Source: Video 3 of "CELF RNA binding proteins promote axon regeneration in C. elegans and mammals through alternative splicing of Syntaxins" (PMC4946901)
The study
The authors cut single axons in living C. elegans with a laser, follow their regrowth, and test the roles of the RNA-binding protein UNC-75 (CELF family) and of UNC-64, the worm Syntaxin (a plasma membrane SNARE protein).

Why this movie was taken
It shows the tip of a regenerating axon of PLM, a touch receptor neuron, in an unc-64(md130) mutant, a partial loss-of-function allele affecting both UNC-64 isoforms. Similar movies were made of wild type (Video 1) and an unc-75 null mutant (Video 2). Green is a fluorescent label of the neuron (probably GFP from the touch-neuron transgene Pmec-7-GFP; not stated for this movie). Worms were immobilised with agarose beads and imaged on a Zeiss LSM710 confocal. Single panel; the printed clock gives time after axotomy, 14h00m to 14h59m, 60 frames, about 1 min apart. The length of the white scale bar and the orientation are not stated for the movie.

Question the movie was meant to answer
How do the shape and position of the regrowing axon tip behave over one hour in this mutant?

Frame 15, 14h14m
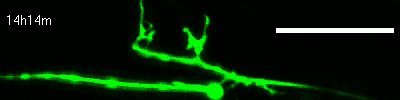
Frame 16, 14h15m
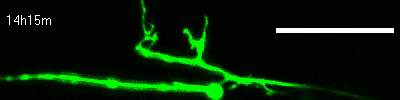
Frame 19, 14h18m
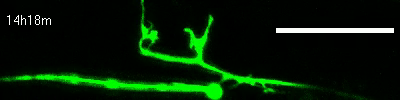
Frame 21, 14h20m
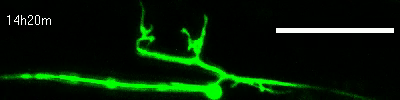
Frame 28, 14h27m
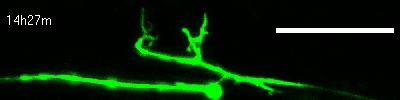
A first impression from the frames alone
The junction is drawn toward the bulb and fork side as the bridge becomes continuous, as if the bridge carries tension. Seen: the spur toward the bulb becomes an apparently continuous bridge around 14h19m-14h20m and remains visible to the end. Between 14h14m and 14h20m the branching point shifts along the shaft toward the fork. It fluctuates later but does not return to its first position. The shaft from fork to junction ends visibly shorter than at 14h00m, while fork and bulb move less. Inference: the bridge may be a contractile or adhesive link that pulls on the regrowing process, and such a tether could help hold the tips back. Reshaping of the webbed base of the branch point could also move its apparent position.

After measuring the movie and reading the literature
Branch point shifts; whether anything pulls is untested
In one movie of a syntaxin mutant worm, the point where a regrowing nerve fibre joins a thin bridge to a swollen end slides about 7 pixels in an hour, but neighbouring structures move too and the fibre first lifts away from the swelling, so whether the bridge pulls cannot be told without cutting it.

The decisive test, cutting the bridge and looking for recoil, cannot be run, and only one unc-64 animal was filmed. What follows is movement seen in 1 of 1 such movie; cause is untested.

A regrowing PLM axon passes a bright bulb and continues leftward to a fork and a tip. If anterior is left, as in the paper's stills, the bulb is probably the near end of the severed fragment; this is inferred.

The junction does move. Its left crotch shifts about 7 px and does not return, while beads on the stump drift slightly the other way. But fork and bulb move as well, about 4.4 and 2.5 px. The fork-junction segment shortens only from 25.5 to 23.1 px; 1.4 px of that falls between about 14h12 and 14h20, as the reader said.

The order of events speaks for remodelling first. The process beside the bulb straightens and rises 4.4 px while the bulb top rises 1.6 px, so their gap widens from 8.7 to 11.4 px by frames 11-15. The bridge brightens later, near frame 21. A weak link is already above background in frame 1, though blur contributes. The free spur thought to become the bridge is a separate filopodium that hangs beside it and later disappears.

Several results favour a pull. After frame 15 the process-bulb gap narrows again, by about 1.3 px. Bridge brightness follows junction position not only as a trend (rho -0.73) but frame to frame (rho -0.50; -0.37 with fork distance; -0.43 with the gap). A shorter gap also makes the link look brighter through blur, so cause and effect are not separable. The crotch-to-bulb distance itself stays flat, 4.3-5.3 px.

The comparison movies are limited. In one wild-type movie, two branch points with no bulb bridge in view close from about 85 to 80 px, so such movement does not require a bridge. In the unc-75 movie thin bridges join axon and bulb from the first frame; their junctions were not tracked.

I judge remodelling most likely (about 60%), a load-bearing bridge possible (about 18%), and body or focus movement a remaining risk (about 15%). The passages and figures read in the source paper do not report the bridge. Contact and reconnection of regrowing touch axons with distal fragments is known, and so is tension-driven junction movement in culture. What is left is a small, unexplained shift in one animal.

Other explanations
1. Bridge carries tension and pulls the junction (about 18%). For: timing near frames 20-21, late 1.3 px narrowing, correlations that survive differencing. Against: first motion is away from the bulb; crotch-bulb gap flat; bulb edge moves left, not toward the growing process on its right; a shorter gap by itself gives a brighter link through blur. Decisive test (cut and recoil) cannot be run. 
2. Body roll, bend or focus change (about 15%). For: much of the middle field rises early, frame 1 is blurred; the other movie drifts and loses focus. Against: stump beads stay within about 1-3 px. 
3. Fusion or reconnection with the distal fragment as cause of the shift (about 7%). For: contact and thickening. Against: none measured; both sides are labelled and the bulb saturated, so GFP transfer cannot be read. 
4. Bridge holds the tips back: the bend at the far tip still moves left from x 137.5 to 133.2, which argues against complete restraint only.

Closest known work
Nearest: PMC3358320 (opened, passages): regrowing C. elegans touch axons track back to the severed distal fragment and reconnection is tested by photobleaching. Same kind of contact; what is left here is only a small branch-point shift beside it, in one animal. 
PMC7255869 (opened): PLM reconnection and fusion, 24 h still, no mechanics. 
PMC5478281 (opened, passages): tension and adhesion move axon junctions in cultured mouse olfactory axons, with force measured; it cites earlier work on branch points shifting when force balance breaks. Same physical idea, not tested here. 
PMC10167995 (opened, keyword passages): dynamin in axonal fusion; nothing on unc-64 returned. 
PMC13578904 (opened, passages): contraction in membrane tubes pulled from chick axons; a possible mechanism only. 
PMC5298879 (search result, not opened): torque and tension in worm touch axons.

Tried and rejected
Box-limited crotch masks hit box corners; their fork and junction columns were discarded, bulb-edge and tip columns kept. Stump phase correlation gave outliers, replaced by patch matching. Thresholds 110 and 140 broke through the bridge in some frames, so 80 is used. Bulb circle fits were unstable. GFP transfer cannot be read. My first wording, that the process lifts 6-7 px away from the bulb, was too strong: that span starts from blurred frame 1 and includes bulb rise; the net widening is about 3 px. Video 1 frames about 23-32 lose focus and are not used. Junction tracking in Video 2 was not attempted.

